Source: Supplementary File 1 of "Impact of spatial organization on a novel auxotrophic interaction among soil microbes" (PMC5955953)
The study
The authors grow the plant-root fungus Serendipita indica on defined agar medium, alone or with the soil bacterium Bacillus subtilis, and test how vitamins, the bacterium and the arrangement of the two in space and time affect fungal growth.

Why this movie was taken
It is one of two time-lapse films (Files 1 and 2) about the effect of thiamine (vitamin B1) on the fungus. The text indicates that this one shows S. indica inoculated as spores on medium without thiamine; the file's own caption does not state the treatment, so this is not certain. Greyscale images without a fluorescent marker, 4x objective, 30 °C. Two fields side by side, unlabelled; the methods say fields were chosen in the interior and at the periphery of each colony, so left is probably interior and right periphery. The printed clock runs from 00:00 to 74:00, read as hours:minutes; 445 frames, so about 10 min per frame (the methods say 1 h). Scale bar 0.5 mm.

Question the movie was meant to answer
Do the spores germinate and hyphae grow under this condition, and if so when, where and how much?

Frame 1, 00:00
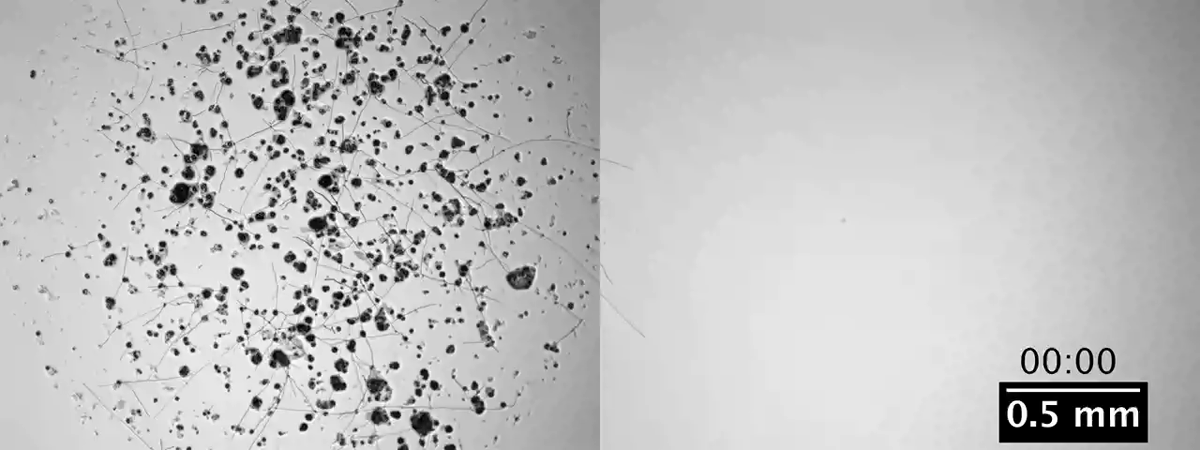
Serendipita indica is a filamentous fungus that colonises plant roots and spreads by thick-walled, multinucleate chlamydospores. A germinating spore pushes out a hypha that extends only at its tip, fed by vesicles carrying wall and membrane material, and branches to form a mycelium. This growth needs carbon metabolism, and pyruvate dehydrogenase, α-ketoglutarate dehydrogenase and transketolase all depend on thiamine pyrophosphate. The study tests whether the fungus can grow without external thiamine; if it cannot make the vitamin, growth should stop once the reserves carried in its spores run out. This film probably shows that thiamine-free case.

The inoculum is dense: the smallest dark bodies, about 20 µm across, fit single chlamydospores, while the larger ones are probably spore clumps. Thin hyphae, some several hundred micrometres long, already run among them, so the clock does not start from wholly ungerminated spores. They may have germinated before filming or been carried over as mycelial fragments; one frame cannot separate these. The peripheral field is almost bare agar, entered only by a few hyphae at its inner edge. These seem to continue hyphae from the spore field, so the two fields may adjoin. New tips crossing that bare agar would be the clearest evidence of growth.

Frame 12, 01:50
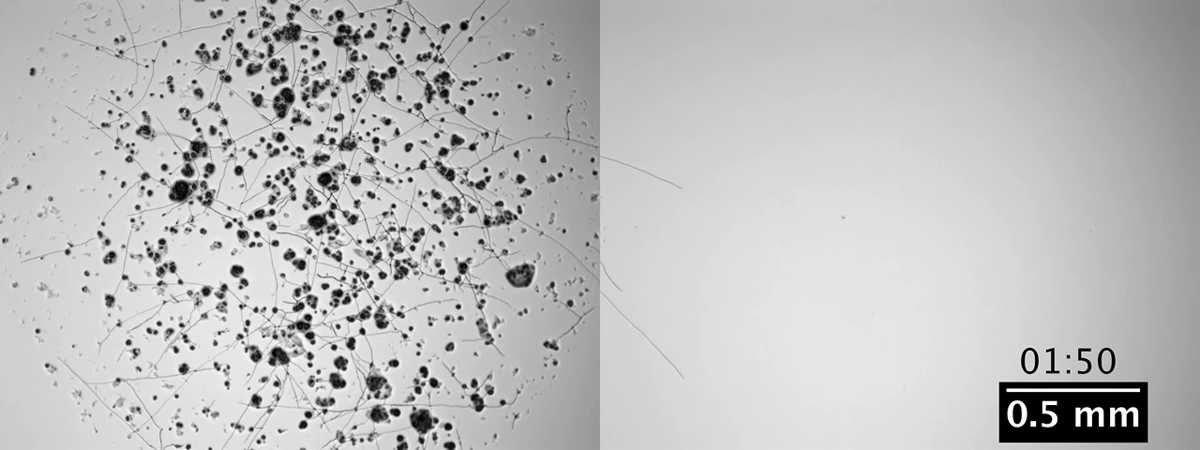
The hyphae are alive and extending, so the fungus begins the film in active growth. Two leading hyphae cross bare agar away from the spore field, each advancing about 0.2 mm, or roughly 110 µm per hour. Their steady advance with no visible lag suggests that vesicle delivery to the tips is already established. Both stay nearly straight and show no branches in the peripheral field, which fits exploratory growth: the fungus probably spends its material on reaching new substrate before filling it in.

Among the spores, existing hyphae also lengthen and additional thin ones appear, one crossing an open gap between spore clusters. The crowding hides whether these are branches or fresh germ tubes. The spore bodies show no clear change in size, and most have no hypha that can be traced to them.

If thiamine is absent, this growth probably runs on vitamin or cofactor carried in the inoculum. Growth this early cannot show that the fungus makes its own; the test is whether the tips keep this pace.

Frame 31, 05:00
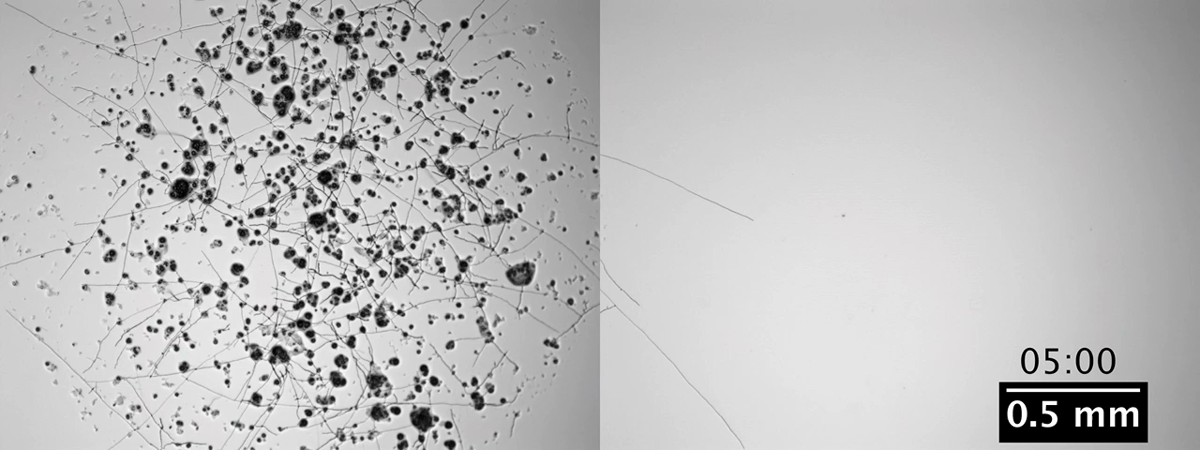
The mycelium keeps advancing in several directions, so the fungus's supply to its tips has not visibly run short by 5 h. The upper leading hypha gains about 0.28 mm (roughly 90 µm per hour) in even steps. The lower one covers at least 0.33 mm and reaches the edge of the field, so its later pace is lost. Hyphae also extend into open agar on the opposite side of the spore field. A shorter hypha beside the lower leader adds only about 0.1 mm, so tips differ in pace, probably through unequal support from the mycelium behind them.

Among the spores, the network thickens: short side hyphae lengthen and new ones fill gaps, which suggests that branching now accompanies extension. Some may still be germ tubes, although most spores show no clear outgrowth or change in size. A short hypha also meets the lower leader near the inner edge; whether it branches from it, fuses with it or merely crosses is unclear.

Continued growth remains compatible with carried-over thiamine.

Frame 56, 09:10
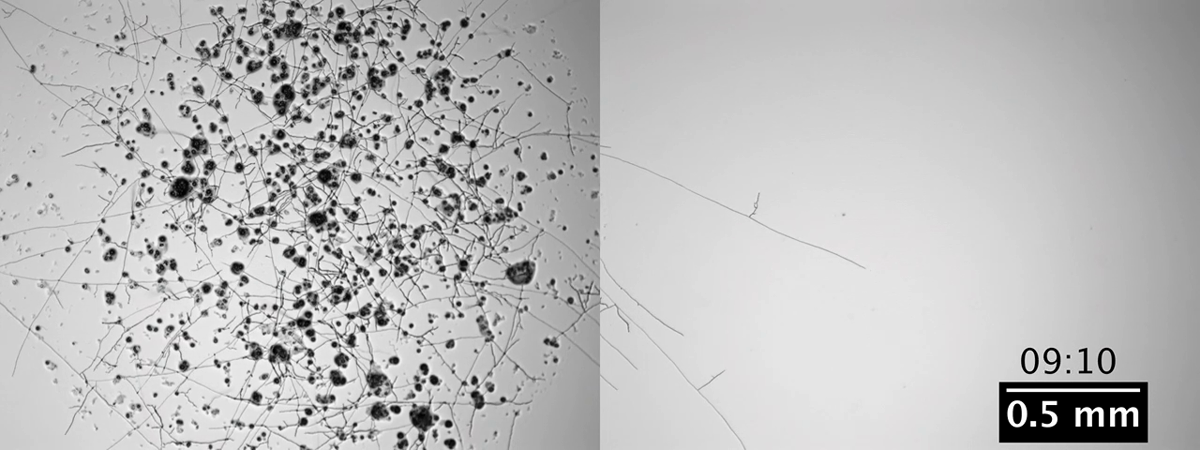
The mycelium now fills in behind its advancing front as well as exploring. The upper leading hypha gains about 0.46 mm at roughly 110 µm per hour, and it branches without slowing. Its first side branch buds by about 06:50 near where its tip stood at 05:00, some 0.2 mm behind the apex and about two hours after the tip passed. The lower leader branches by about 06:20. Both branches are still only about 0.1 mm long and slower than the main tip; the upper one is kinked. This subapical branching suggests that older compartments receive enough wall material to found new tips, with most of it probably still going to the leaders. The companion hypha adds about 0.2 mm, and others enter the peripheral field.

Among the spores, many short side hyphae lengthen and the mesh becomes denser, while the spore bodies show no obvious change. If thiamine is absent, 9 h has not exhausted whatever supports growth; carried-over reserves remain a sufficient explanation.

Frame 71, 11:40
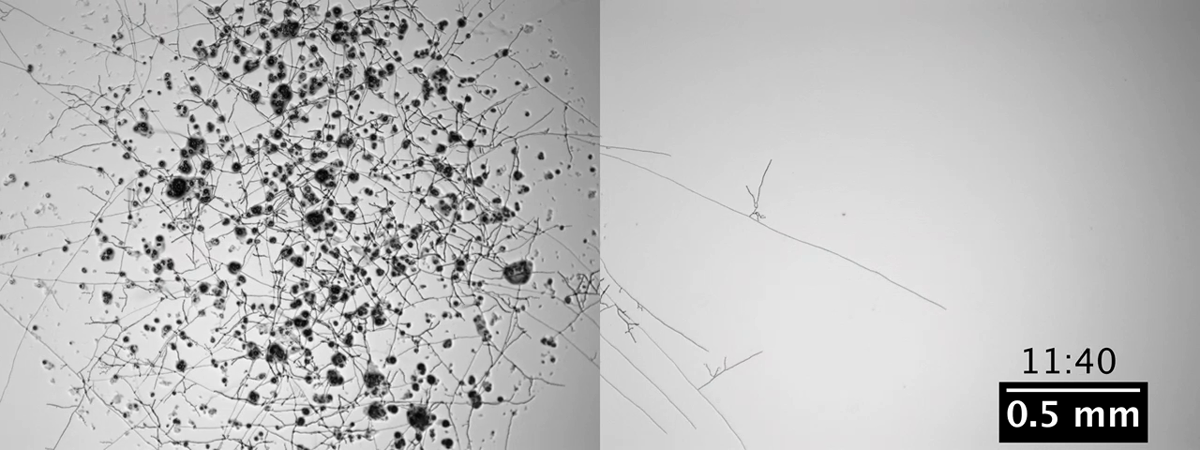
The mycelium is speeding up at its front while its branches begin to branch in turn. The upper leading hypha gains about 0.34 mm, roughly 135 µm per hour against about 110 before, so its tip still receives ample wall material. Its side branch doubles to about 0.2 mm, with a second short branch at its base. The lower leader's branch reaches nearly 0.3 mm and bears several secondary branches, the first visible by 10:10. A compact, kinked tuft forms near the inner edge, so exploring and space-filling growth now coexist.

The companion hypha adds only about 0.1 mm, whereas neighbours below it add roughly 0.2 to 0.3 mm; tips still differ in support. Another hypha enters beside the upper leader and extends about 0.25 mm.

Among the spores, side hyphae lengthen and the mesh tightens further, with no clear change in most spore bodies. Nothing here suggests thiamine limitation yet: either reserves are still sufficient, or the fungus has another supply.

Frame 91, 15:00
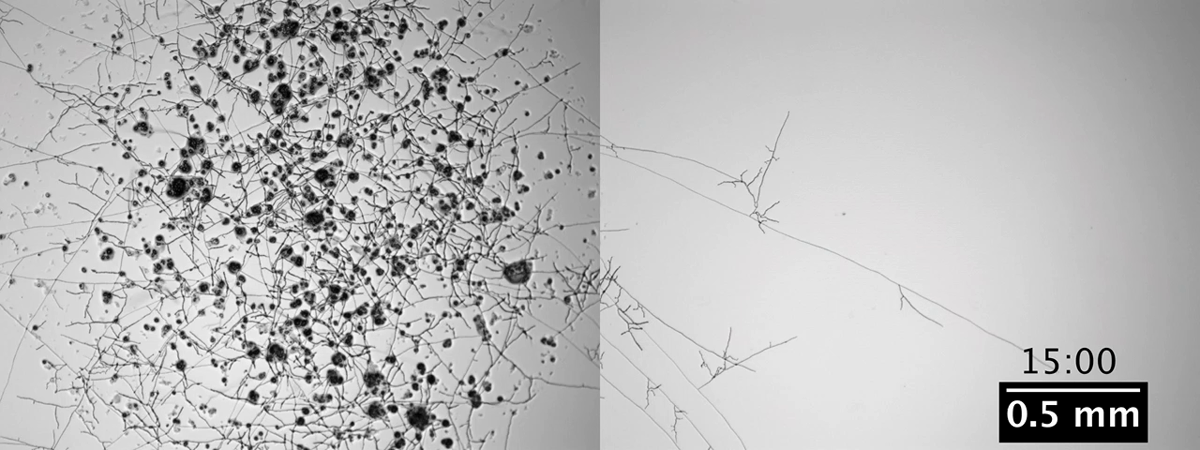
The mycelium keeps exploring while branching spreads outward along its hyphae, so neither tip growth nor the founding of new tips yet shows a general shortage. The upper leading hypha holds roughly 115 to 135 µm per hour until about 13:50, after which the printed clock hides its tip. A second side branch appears on it by 12:50, about 0.35 mm behind the apex and 0.6 mm beyond the first. It reaches about 0.2 mm and begins to branch. The lag is again two to three hours after the tip passed, so compartments probably must mature before they branch. The first branch adds roughly 0.2 mm and its base becomes a kinked tuft.

Hyphae now meet. The companion hypha crosses the lower leader's branch system between 13:00 and 13:50 and grows on. That branch's own tip stands still from about 13:10 to 14:20, then resumes, so a pause need not mean failure. The hypha beside the upper leader reaches the first branch's tuft by about 14:30 without a visible continuation; fusion cannot be resolved.

Among the spores, network length rises as fast as before, with little change in most spore bodies. Carried-over thiamine still suffices as an explanation.

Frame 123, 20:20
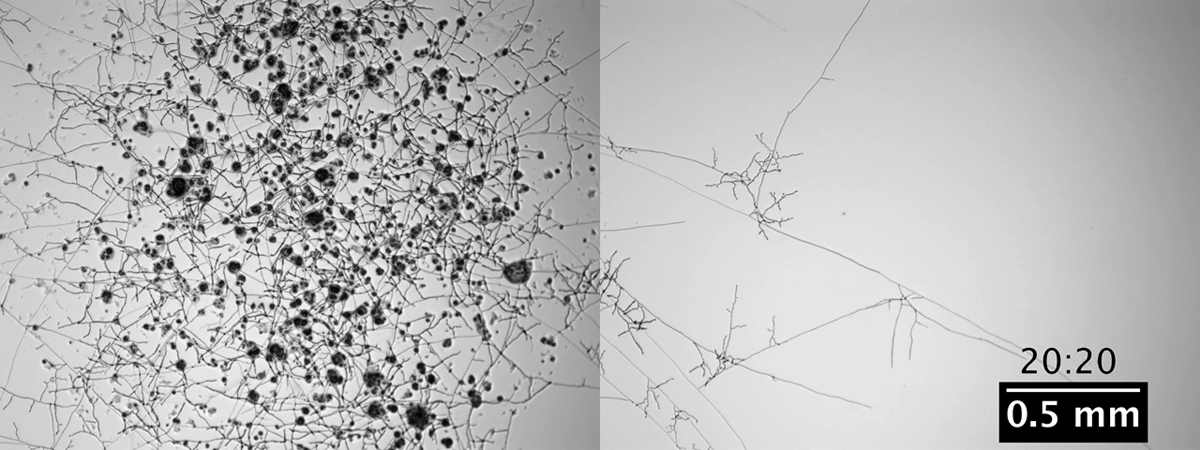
The mycelium now turns side branches into new explorers, so its peripheral network widens while the spore field fills more slowly. The upper leader's first side branch sends a straight shoot about 0.5 mm outward and out of view, accelerating from roughly 60 to 115 µm per hour, nearly the leader's pace, probably because more of the shared supply reaches this tip. From the same tuft, a growing front follows the leader itself by 16:40, later at nearly 120 µm per hour; it may be a second hypha guided along the first.

Beyond the lower tuft, the companion hypha and the lower leader's branch advance at about 70 to 100 µm per hour. The latter meets an offshoot of the upper leader's second branch near 18:40, runs beside it and reaches the second branch by about 19:40. After some 30 min a tip continues in the same line by 20:10, so crossing explains this better than fusion, which is not excluded.

Among the spores, network length grows at little more than half its earlier rate. In the companion film, probably the thiamine-supplied case, the spore field keeps a faster pace, so thiamine may already be limiting the oldest region. The front still shows no general shortage.

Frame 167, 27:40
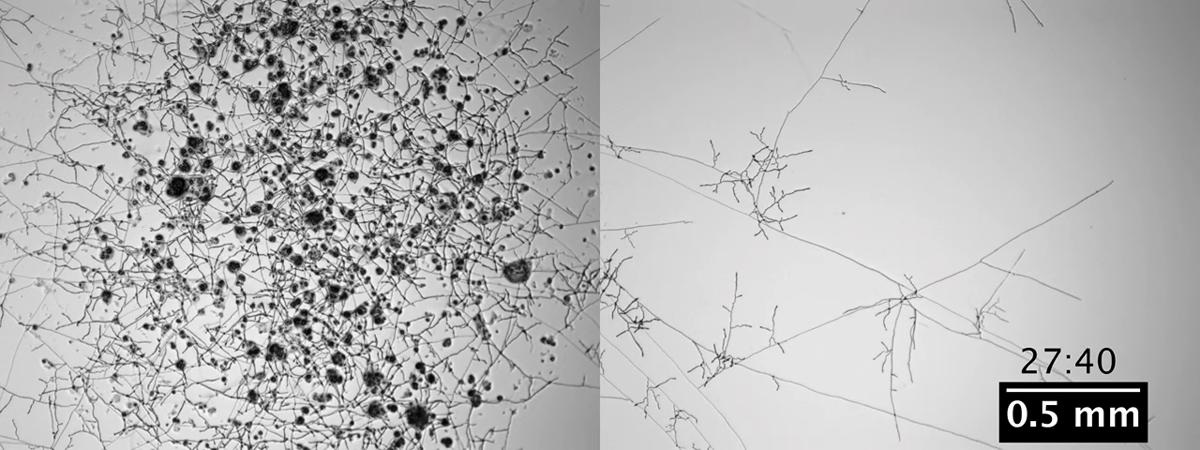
The mycelium now concentrates growth in a few outer shoots, while its older parts nearly stop. The tip that emerged at the upper leader's second branch, in line with the hypha from the lower tuft, crosses the leader by about 20:30 and advances 0.8 mm at about 110 µm per hour. By about 23:40 this shoot branches only some 0.1 mm behind its tip, so branching does not always need a lag of hours; that branch reaches nearly 0.4 mm.

Other tips slow or stall. A hypha rising from the distal leader crosses the shoot's side branch near 24:40 and halts by about 25:00, only 0.1 mm beyond, while side branches form a tuft near its base. A hypha that had entered between the two leaders barely moves, and the spore-field mesh gains only about 7% in length.

Selective supply to the leaders could explain this contrast, as could early thiamine shortage. Depletion of other nutrients is less likely, because in the companion film, probably with thiamine, both fields keep filling and the peripheral network is now about two and a half times as long. The fast tips argue against colony-wide exhaustion by 27:40.

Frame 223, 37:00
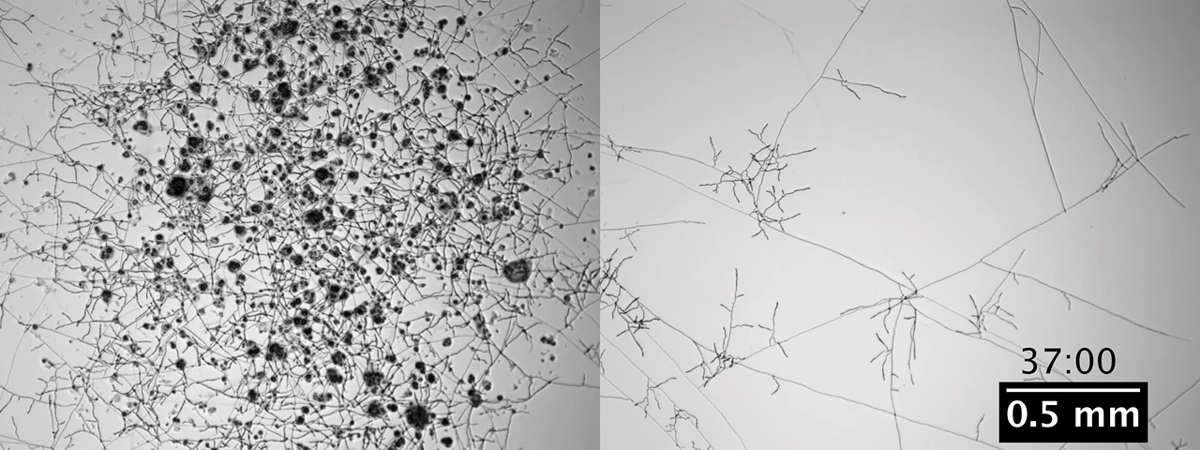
Growth at the front is now failing tip by tip, but at least one halted tip can restart. The outer shoot speeds up to about 150 µm per hour, gains some 0.3 mm, then stops abruptly near 29:40. It stands still for about six hours, and from 36:10 a new tip emerges at its end with a small kink and extends at roughly 55 µm per hour. Its first short side branches had appeared by 27:50, while the apex still ran; they lengthen and multiply into a tuft after about 31:00, as if wall material that no longer reached the apex went to other sites. The shoot's long side branch slows from about 100 µm per hour and halts by about 33:00; its last 0.1 mm then turns pale, probably as cytoplasm withdraws.

Two hyphae entering from beyond the field, one perhaps a returning explorer, extend at roughly 65 to 110 µm per hour. One crosses the halted shoot and grows on; the other reaches it by 37:00.

An abrupt, reversible stop suggests interrupted local supply rather than final exhaustion; in another basidiomycete, septa can close with growth conditions (PMC2695808). The spore-field mesh barely changes, whereas the companion film, probably with thiamine, now has about four times this peripheral network.

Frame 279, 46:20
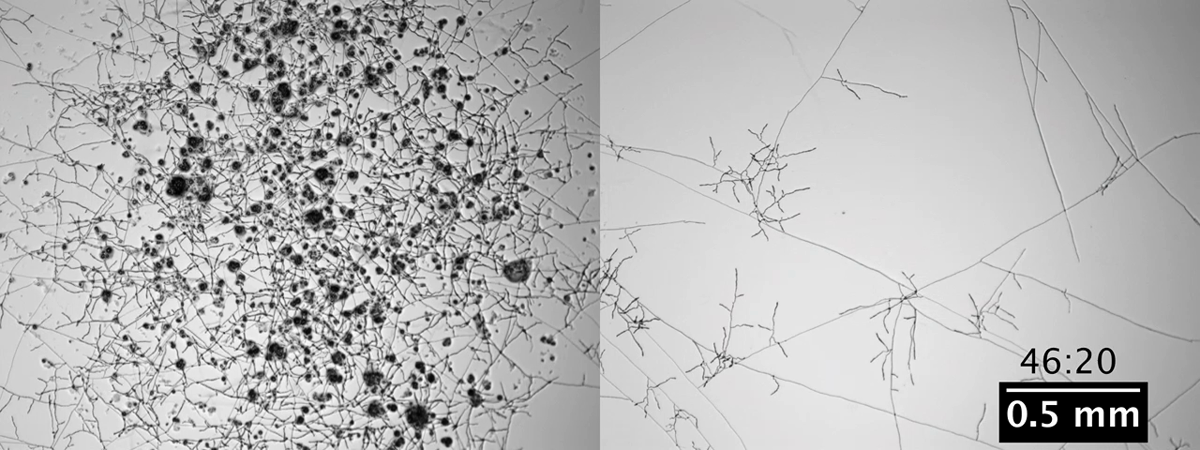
The last explorers in view are running out of growth or leaving the field, so the stall becomes nearly general. The incoming hypha that had just reached the outer shoot crosses it, again showing that contact need not stop a tip. It then slows from about 60 µm per hour to below 20 and nearly halts by about 43:10, some 0.2 mm beyond the crossing. Behind this tip, the stretch just past the crossing pales from about 41:40 while the end stays dark, as if the tip were being cut off from the hypha supplying it.

Other tips still recover. The outer shoot, restarted shortly before, grows out of view by about 37:40. The pale end of its long side branch darkens again by about 39:00 to 41:40, and a new tip then emerges with a kink by 42:50 and soon leaves the field. Returning cytoplasm probably made this restart possible. The other incoming hypha hesitates for about 40 min near 38:00 and leaves before 40:00. The later fate of these three is unknown.

The tufts and spore-field mesh barely change, while the companion film's network, probably with thiamine, keeps growing. Exhausted thiamine fits this difference, although the two films carry no treatment labels.

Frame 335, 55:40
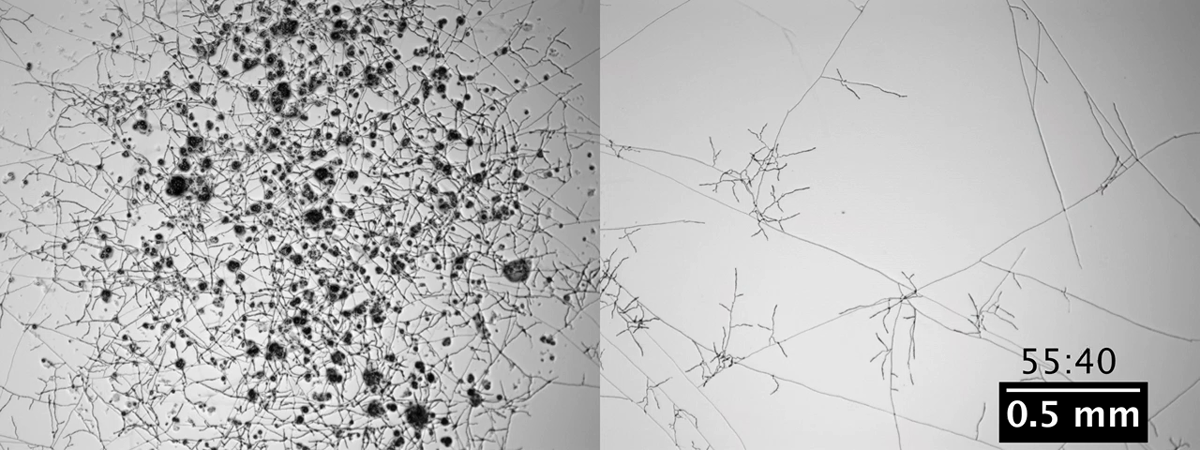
The mycelium is now almost arrested: over more than nine hours, its visible tips found no clear new branches and no explorer crosses fresh agar. The last hypha to slow, beyond its crossing of the outer shoot, creeps about 30 µm, or 3 µm per hour against about 60 when it arrived. The stretch just behind its tip has nearly lost its contrast, while the end stays dark.

Hyphae keep their positions, but some begin to fade: in the periphery contrast drops by about 5%, and a short side branch of the outer system pales strongly. Spore edges stay sharp, so defocus does not explain this. Cytoplasm is probably being withdrawn from some compartments or lost from them; without a viability marker these cannot be separated. No tips visibly swell into chlamydospores, and the spore-field mesh does not thicken.

In the companion film, probably with thiamine, the peripheral network is now roughly eight times as long and round swollen bodies form on it. That makes general medium depletion or drying poor explanations for the arrest and favours exhausted thiamine; resumed growth after adding thiamine would be the decisive test.

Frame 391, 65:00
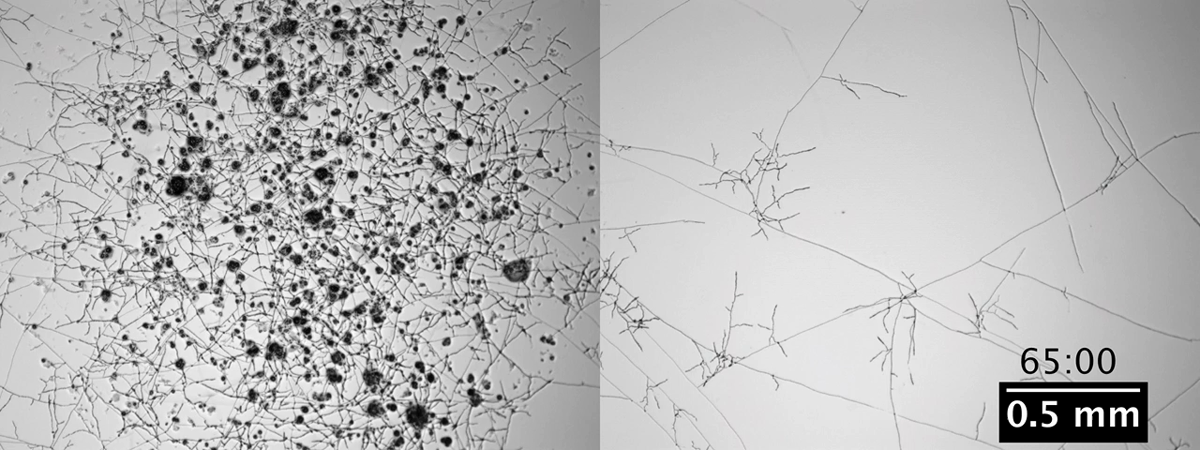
The mycelium stays arrested for another nine hours while more of its hyphae fade. The last hypha to slow advances by only about 13 µm, and no tuft or spore-field hypha visibly lengthens or branches. The stretch just behind its tip has lost nearly all contrast, leaving the dark end apparently isolated. In the periphery average hyphal contrast falls by roughly another 7%, and about 5% of the hyphal length has now lost most of its contrast; thin hyphae among the spores fade too.

Patchy loss beside hyphae that stay dark points to emptying of individual compartments rather than a change of focus. In the smut fungus Ustilago maydis, hyphae leave empty sections behind as cytoplasm moves forward and is walled off (PMC3098242); here it could equally be starvation, with recycling of old compartments, or local death. Chitin-rich walls can outlast cytoplasm, so the remaining outlines do not show life. If material is recycled, it has not restarted an explorer in view.

The hyphae hold their positions relative to one another, so the agar is not visibly shrinking and severe drying is unlikely. The sequence still fits a fungus that grew on carried-over thiamine and then ran out, if this is indeed the thiamine-free treatment.

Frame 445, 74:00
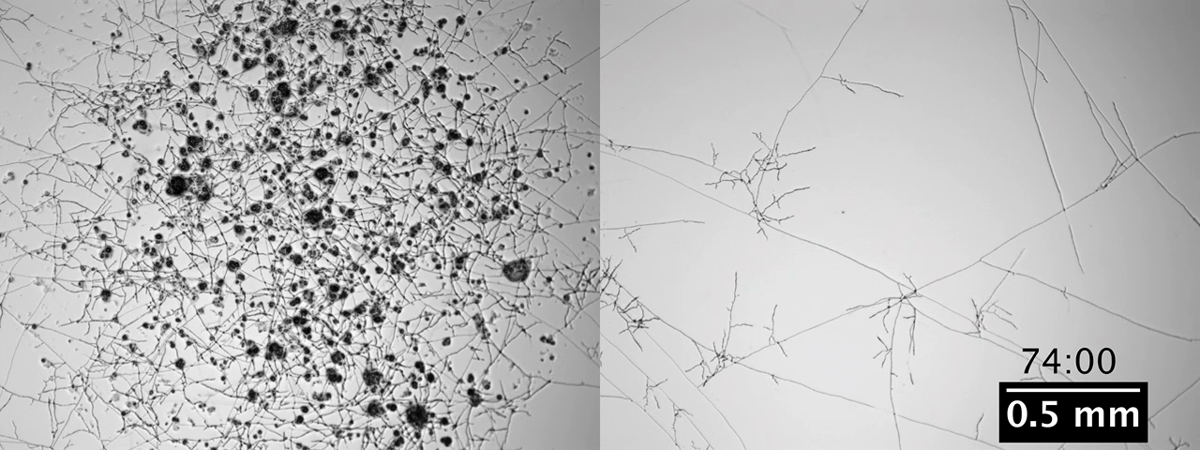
The mycelium ends the film arrested and slowly fading: over these nine hours the last tip to slow gains less than 10 µm, no tuft gains a clear branch, and the spore-field mesh does not thicken. That tip ends about 0.25 mm beyond its crossing. About 8% of the peripheral hyphal length has now lost most of its contrast, so emptying of compartments continues, while spore bodies keep their size.

Overall, pre-existing hyphae grew at about 100 µm per hour for a day, then failed tip by tip between roughly 25 and 43 h, with some tips restarting after hours of standstill before leaving view. Such a delayed, staggered stop suits a cofactor reserve diluted by growth, and later work confirms that *S. indica* cannot make thiamine (PMC11440039). The companion film, probably the supplied case, supports this: at the same clock time its mycelium covers both fields and bears many new round bodies, probably chlamydospores, whereas none form here. The treatment labels are inferred, and faded hyphae cannot be called dead without a viability marker. Germination stays unresolved, because hyphae were present from the start and crowding hid the outgrowth of single spores.

